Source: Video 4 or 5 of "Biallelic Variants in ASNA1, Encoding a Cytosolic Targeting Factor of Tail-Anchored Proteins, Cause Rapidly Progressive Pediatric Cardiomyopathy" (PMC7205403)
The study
The authors found variants in ASNA1 in two siblings with early infantile heart muscle disease. ASNA1 is a cytosolic chaperone that delivers tail-anchored proteins to the ER membrane. They made zebrafish carrying a CRISPR/Cas9 mutation in asna1 (the Δ7 allele) and examined their hearts and circulation.

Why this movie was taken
It belongs to the pair of movies on heart contraction and on blood flow in the dorsal aorta and cardinal vein; the view suggests this is the blood flow one. Two stacked panels, each apparently the tail end of one larva: top labelled Control, bottom labelled asna1-/- (homozygous mutant). It appears to be plain transmitted-light colour imaging with no fluorescent marker. The printed clock runs from 0.0 to 2.8 s over 71 frames. There is no caption; the exact age, control genotype and scale are not given, and the vessels are not labelled.

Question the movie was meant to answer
How does blood flow in the vessels of the asna1-/- larva compare with that in the control?

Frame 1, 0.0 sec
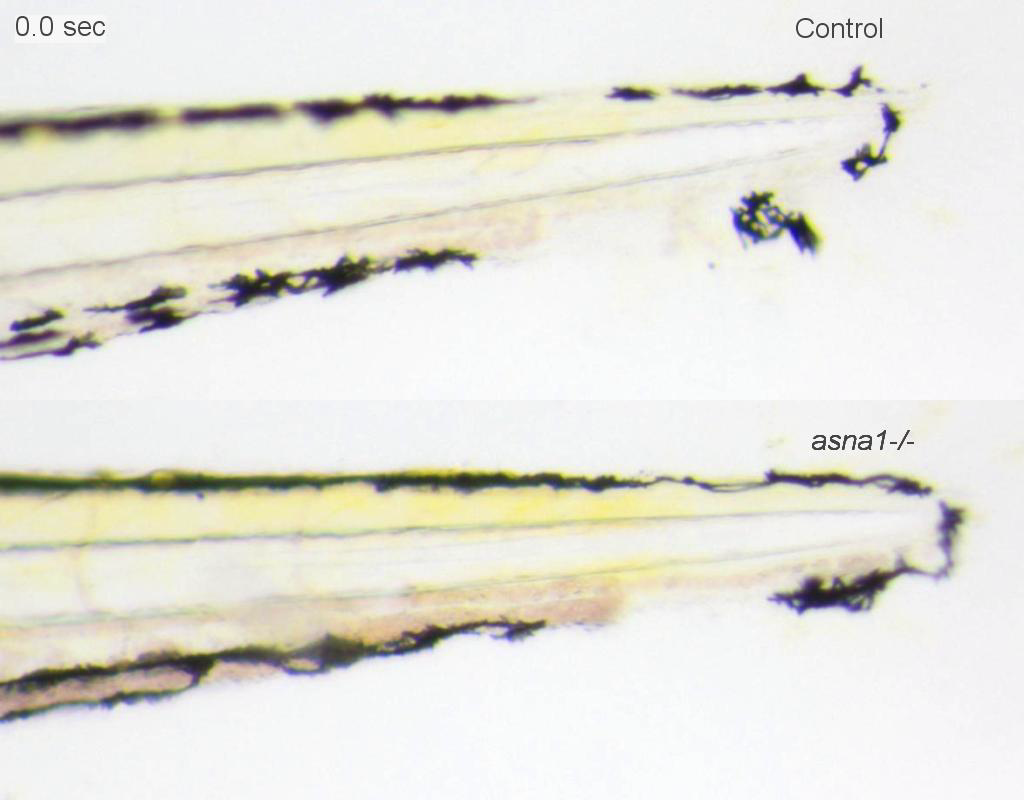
Each larval tail holds the far end of a closed circuit. The heart drives red cells tailward through the dorsal aorta, just beneath the notochord (the clear rod between two fine lines), and near the tail tip the aorta turns back into the caudal vein, which runs below it and continues into the cardinal vein toward the heart. In zebrafish larvae, arterial flow normally surges with each beat, while venous return is smoother. Haemoglobin gives the blood its own contrast, so red cells can act as flow tracers without a label.

The experiment uses this distant loop as a readout of the heart. Asna1 delivers tail-anchored proteins to the ER membrane; if its loss weakens the heart muscle, red cells should move more slowly, stall or pool here.

At this moment both larvae have an intact notochord, dorsal and ventral melanophore stripes, and blood beneath the notochord, so the mutant has built a tail axis and made haemoglobin-bearing cells. Its ventral vessels carry a denser haemoglobin tint, especially between the ventral melanophores and where the tinted strip ends abruptly short of the tail tip; the control's tint is fainter. That could mean packed, slow blood in the mutant, but vessel width, focus or illumination could also explain it. A single frame cannot show flow.

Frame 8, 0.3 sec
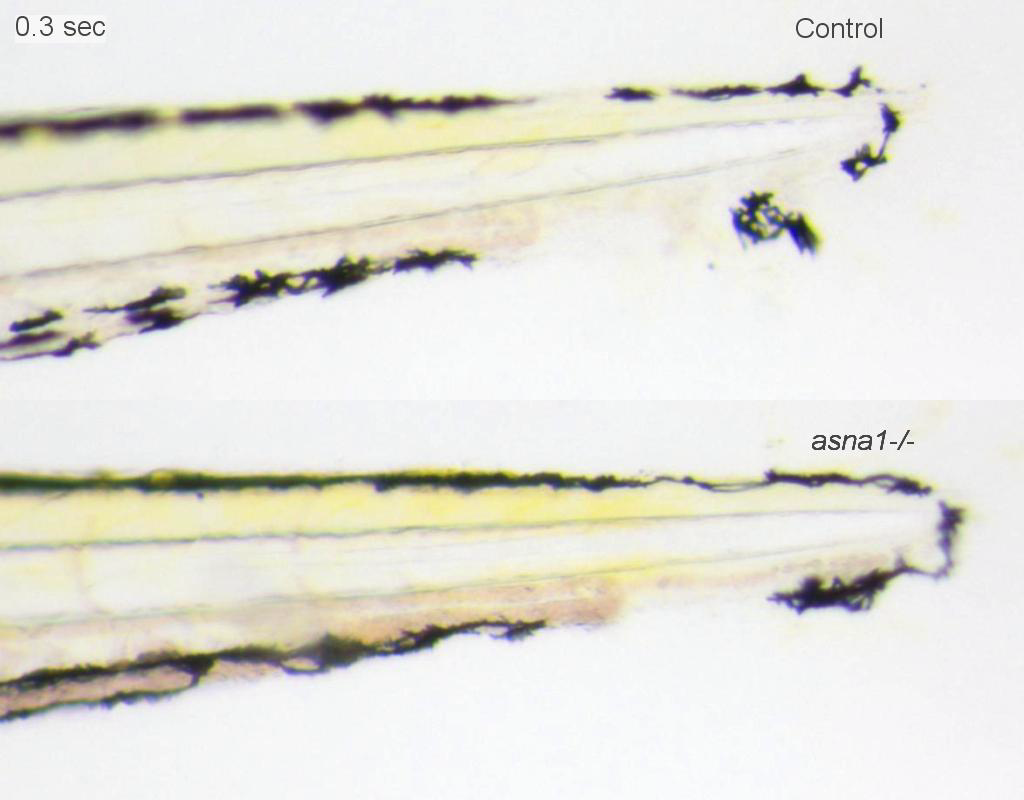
Blood is moving in both larvae, and far more slowly in the mutant. Single red cells and small plasma gaps travel tailward just beneath the notochord, in the aorta, and headward in the vein below it. The notochord is almost equally tall in the two larvae, so it serves as a ruler. Over this 0.3 s the control's aortic cells cover about two notochord heights and its venous cells nearly as much. The mutant's aortic cells cover about two thirds of a height, and the clumps in its vein only about a quarter. The mutant's haemoglobin-rich segments between the ventral melanophores keep their outline because the vein wall is fixed, while the cells inside them creep toward the heart.

The blunt end of the tinted strip, present in both larvae, is where aorta and vein join in a tight turn, so it is not a pool of stagnant blood. In the control, separate cells beyond that turn also run through fine vessels near the isolated ventral melanophore, and the faint patch there changes as they pass.

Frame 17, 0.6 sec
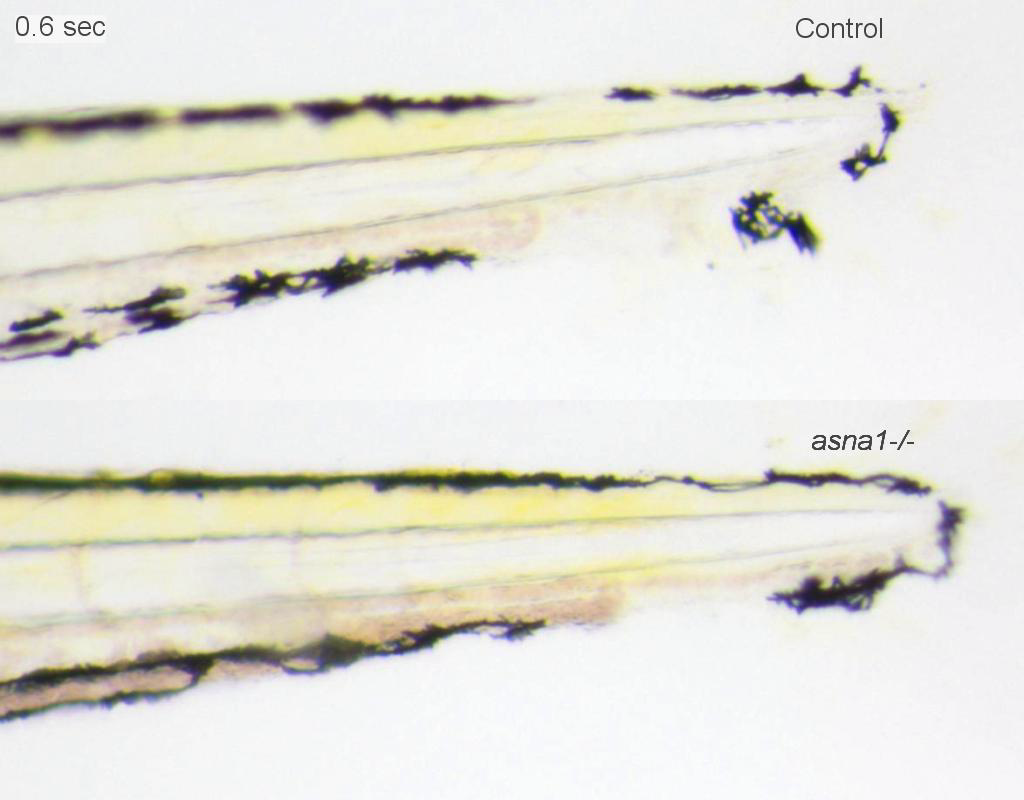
The mutant's circulation stays open but sluggish. Over about 0.36 s its aortic red cells advance roughly one notochord height toward the tail and its venous clumps slip about a third of a height toward the heart, while the control's aortic cells cover two to three. In neither aorta does the blood reverse, so both hearts still drive net forward flow.

The thin tinted lines crossing the mutant's notochord are intersegmental vessels with moving contents, not segment boundaries. In the one nearest the trunk, a pale, cell-poor gap slides slowly down from the dorsal muscle toward the vein, and in another the cells also descend, so both are working as veins. The control has the same vessels at similar spacing, but its cells are sparser and pass quickly: one climbs from the aorta toward the back during this interval. Arterial and venous intersegmental vessels in nearly equal numbers are the normal trunk pattern (PMC6294260).

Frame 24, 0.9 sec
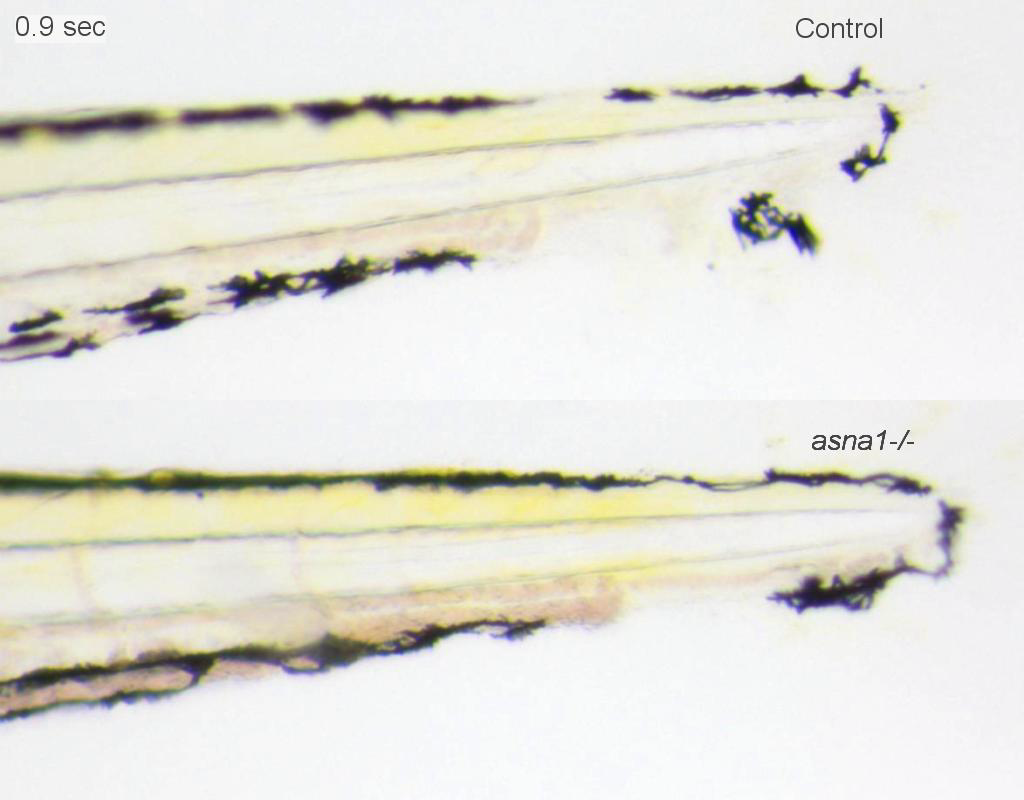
A red-cell-rich stretch of blood moves down the mutant's aorta in this interval, advancing roughly two thirds of a notochord height toward the tail while keeping its shape. Because it holds together, the tint of the whole vessel barely changes even as its contents are replaced. The mutant's venous clumps move about a quarter of a height toward the heart. In the control, aortic and venous cells each cover about two heights or more, in opposite directions.

The control's hook-like bend is the place where the aorta turns back into the vein, with the opposite streams meeting at it. Its changing outline comes from cells and gaps passing through. Fainter tint beyond the turn belongs to fine vessels toward the tail tip. The control's cells return headward there at less than half their aortic speed, and in the mutant they only creep.

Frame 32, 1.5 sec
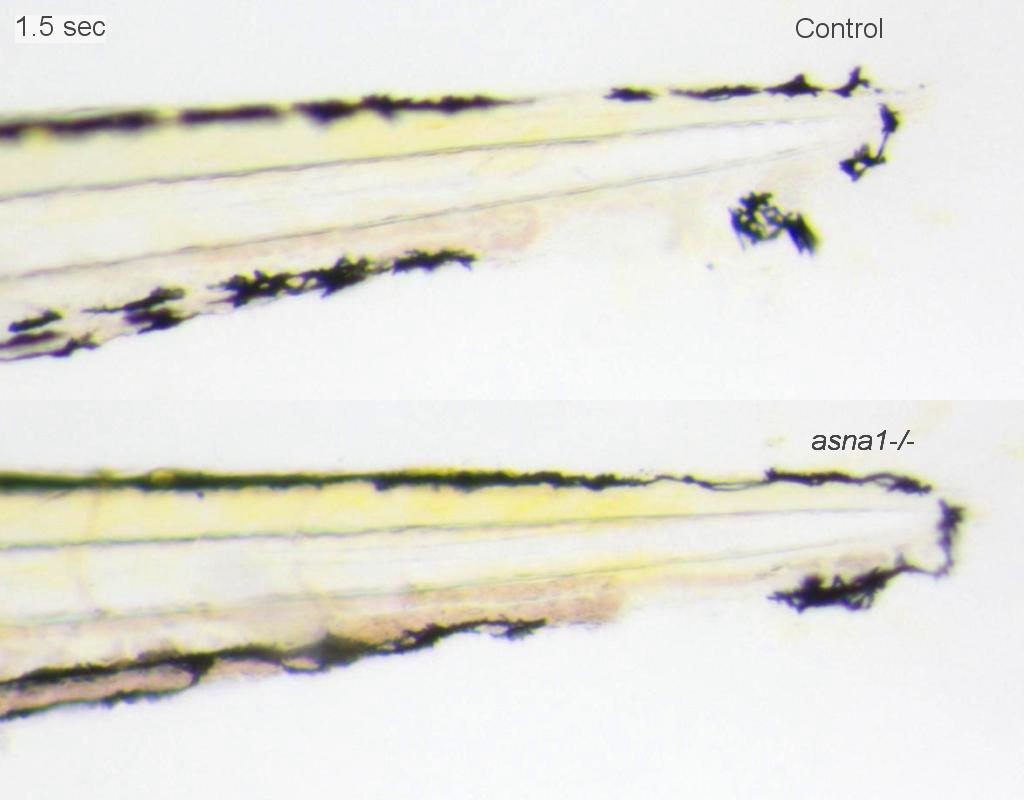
New red cells enter one of the mutant's intersegmental vessels. This vessel, between the two more easily seen lines, carried no trackable cells until about 1.0 s. Dark cells then appear at its ventral end, by the aorta, and start to climb, having covered about a sixth of the vessel by 1.2 s. It is therefore arterial in its flow, whereas its two visible neighbours carry cells down toward the vein. Intermittent filling of such a side branch is what low arterial driving pressure might produce, although chance distribution of cells at the branch point could also do it.

The larger vessels keep their pattern: slow tailward flow in the mutant's aorta, slower headward creep in its vein, and roughly threefold faster aortic flow in the control. The last view, printed 1.5 s, is out of sequence, so this interval can be followed only to 1.2 s.

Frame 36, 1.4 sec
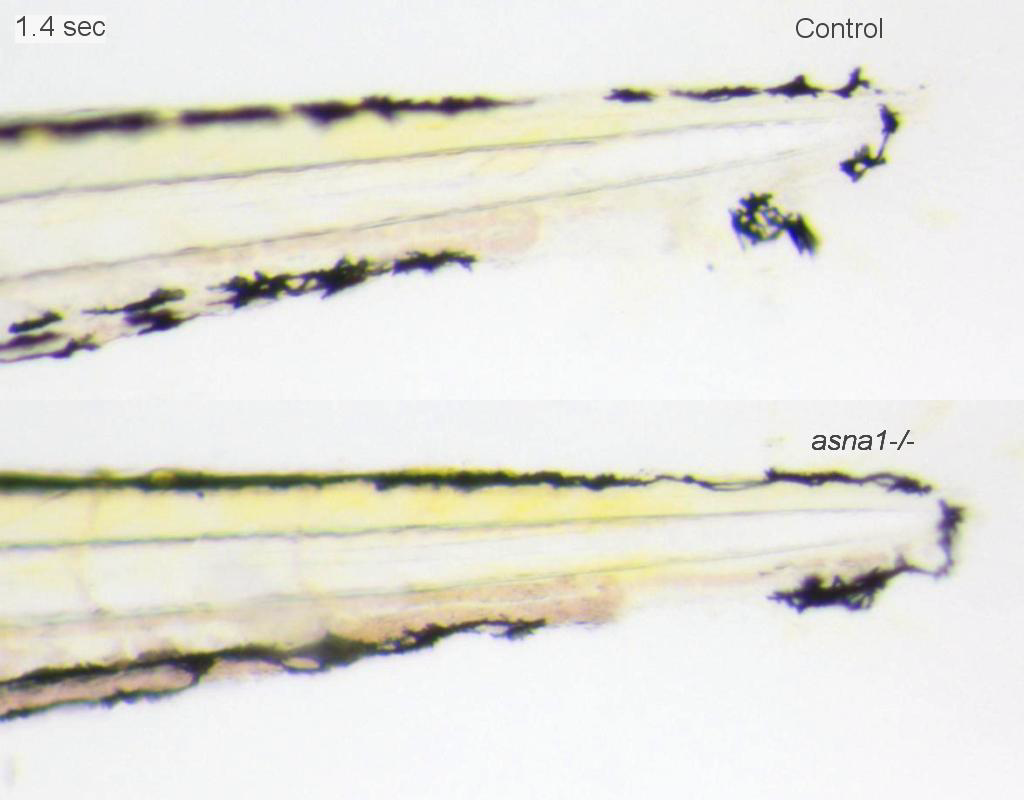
The control's aortic cells cover about one notochord height in roughly 0.1 s, while the mutant's aortic cells cover about a third and its venous clumps about a tenth. The printed 1.5 s view before this one is a misplaced copy of a slightly later image, and another view in between prints 2.6 s. The true sequence runs from 1.3 to 1.4 s, and read in that order the blood keeps its direction.

The more even look of the control's bend, compared with the 1.5 s view, fits cells rounding the turn between those moments. The mutant's newly filling intersegmental vessel still holds cells near its ventral end. Steady tint in the main vessels thus means steady throughput, fast in the control and slow in the mutant, and not stasis.

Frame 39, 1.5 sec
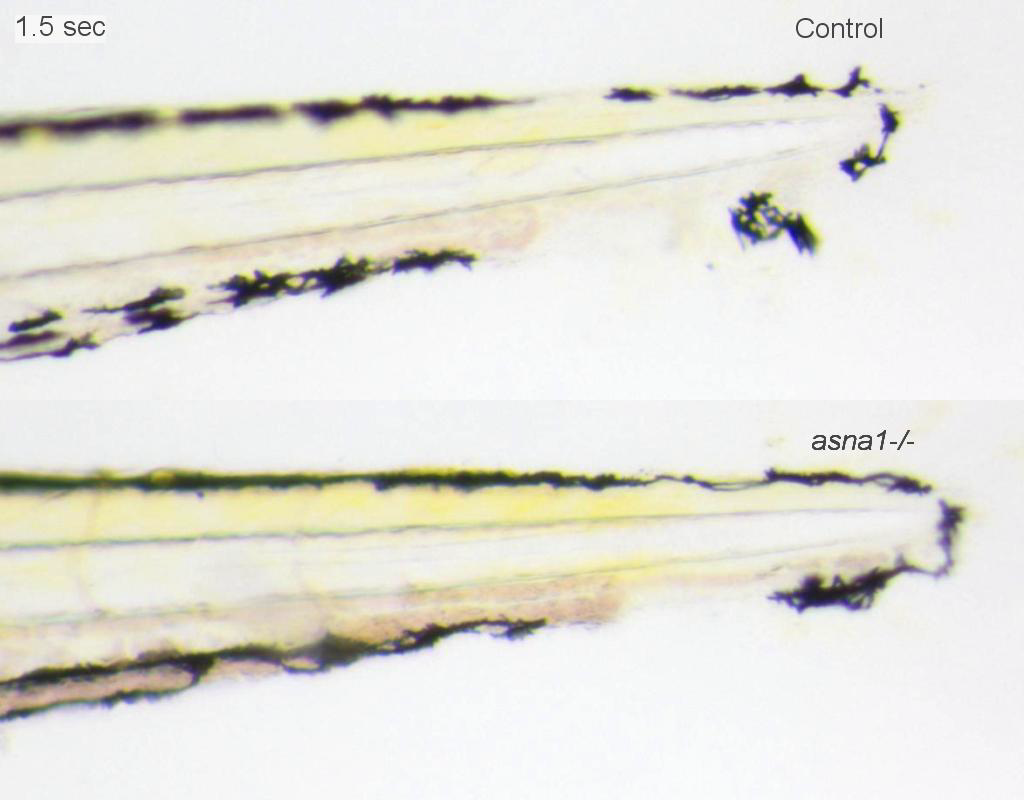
The blood's speed surges and slackens, so the heart's pulse reaches the end of the tail in both larvae. In this 0.12 s the control's aortic stream slows to about two thirds of its average, then starts to pick up again. The mutant's aortic stream also accelerates, by about a third, but from a much lower base, and its venous clumps keep creeping headward without an obvious pulse.

Such surges recur about every 0.18 s in the control and 0.21 s in the mutant by the printed clock. That would mean five to six beats per second if each is one beat, more than the 2.7 per second reported for wild-type embryos (PMC10721208). The printed clock may run fast. Distance per surge does not depend on it: aortic cells advance about 1.1 to 1.5 notochord heights per surge in the control and 0.45 to 0.6 in the mutant. The mutant's heart is therefore probably moving less blood each beat, more than beating slower.

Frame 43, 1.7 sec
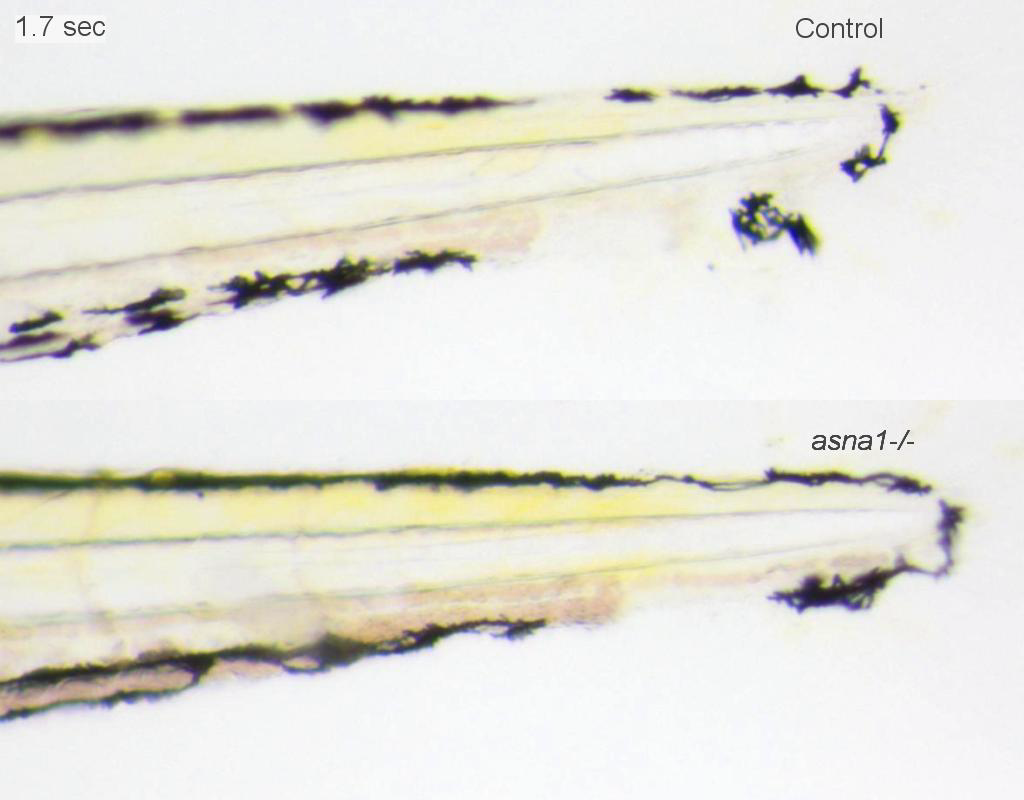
The mutant's aorta passes through a slow phase between two surges, dropping by about a third before speeding up again, and its cells still move only forward. The control's aortic stream quickens over the same 0.16 s and carries its cells a little over one notochord height. The mutant's aortic cells cover less than half a height and its venous clumps about a seventh.

The control's bend looks more even again because a different set of cells is rounding it.

Both tails hold still apart from slight drift, with no muscle twitch, probably because the larvae are anaesthetised or restrained. The blood's displacement is therefore its own and not the body's. Where the mutant's intersegmental vessel nearest the trunk joins the vein, denser cells are beginning to move down.

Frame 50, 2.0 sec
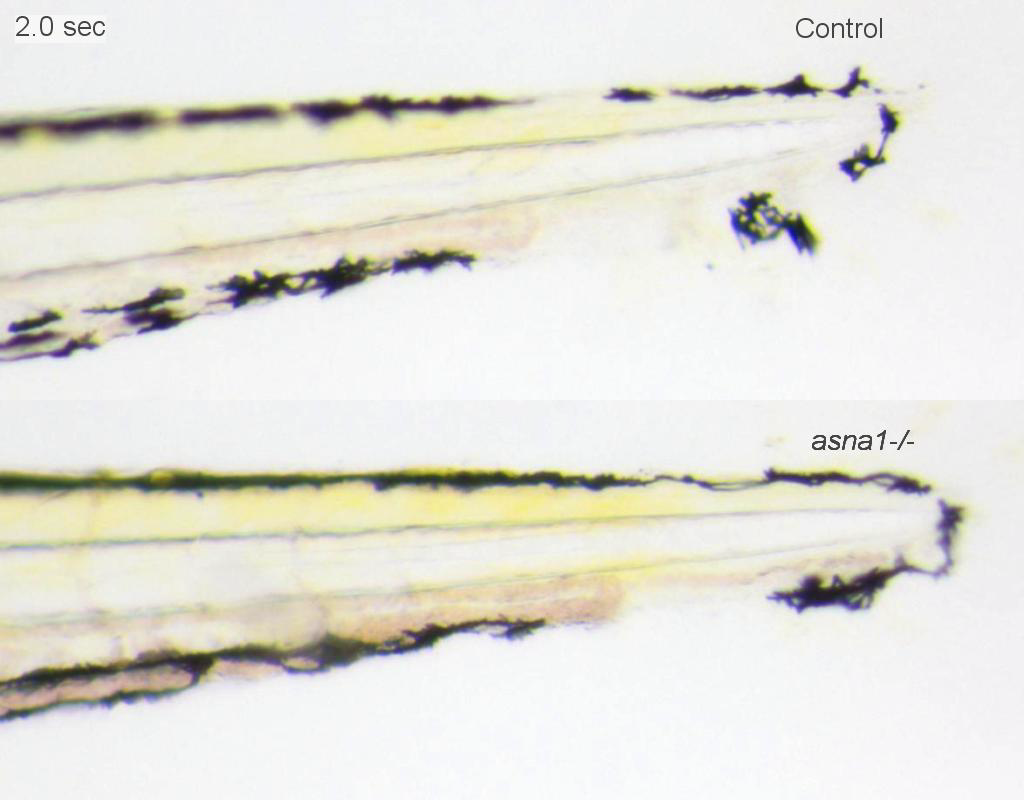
Red cells climb the mutant's newly filling intersegmental vessel. Over these 0.3 s the leading cells rise from near the aorta to most of the way across the notochord, with more following from below. A true filling front has therefore crossed this vessel, unlike the other lines, where cells descend toward the vein. At the base of the descending vessel nearest the trunk, a dense clump slides toward the vein. The two directions show that the mutant's trunk loop, from aorta up to the dorsal vessels and back down, is perfused, only slowly.

In the main vessels the mutant's aortic cells advance about two thirds of a notochord height and its venous clumps about a quarter, against two heights or so in the control. The control's tint also varies locally as groups of cells and plasma gaps pass, so a paler moment there is not a loss of blood.

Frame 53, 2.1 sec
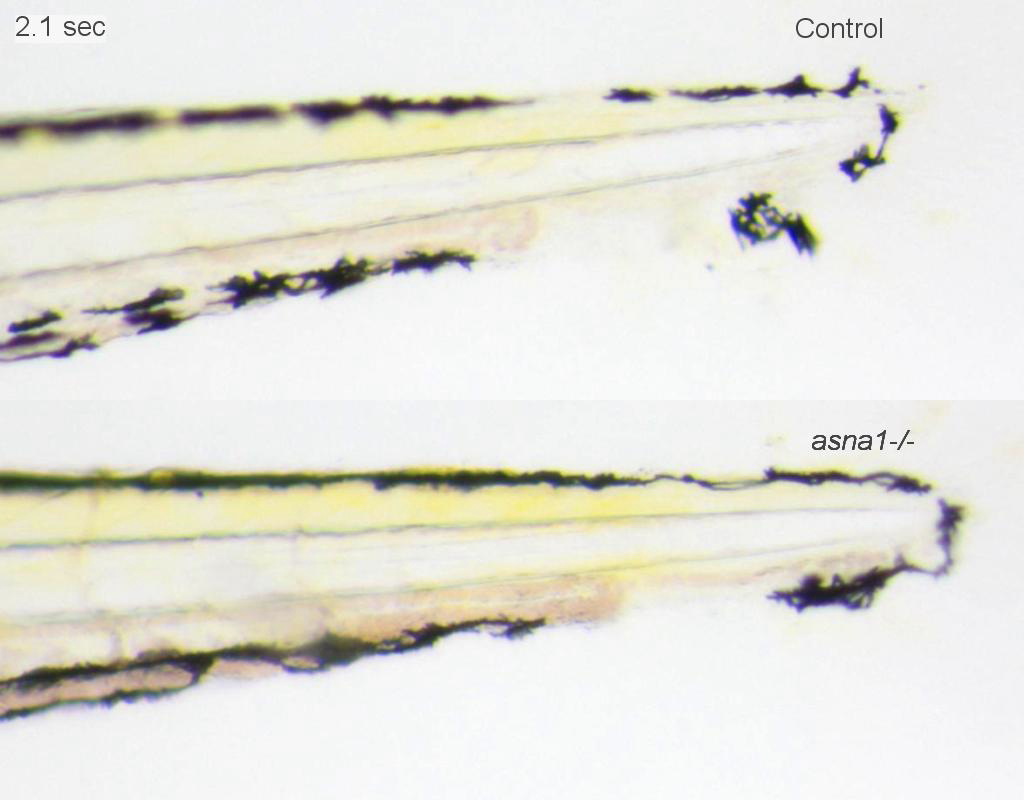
A dense clump of red cells drains down the base of the mutant's intersegmental vessel nearest the trunk and is about to join the vein, standing out as a short dark rod between aorta and melanophores. In the neighbouring arterial vessel, the leading cells approach the dorsal edge of the notochord. Both move slowly: over this 0.12 s the mutant's aortic cells cover less than a third of a notochord height, and its venous clumps about a tenth. The control's aortic cells cover about three quarters of a height or more.

The pale, rounded patch beneath the mutant's notochord stays fixed, so it is not a travelling plasma gap. It is probably out-of-focus tissue or material over the vessel, and not an obstruction. Patterns of red cells that enter on its head side emerge on its tail side after the delay expected from their speed.

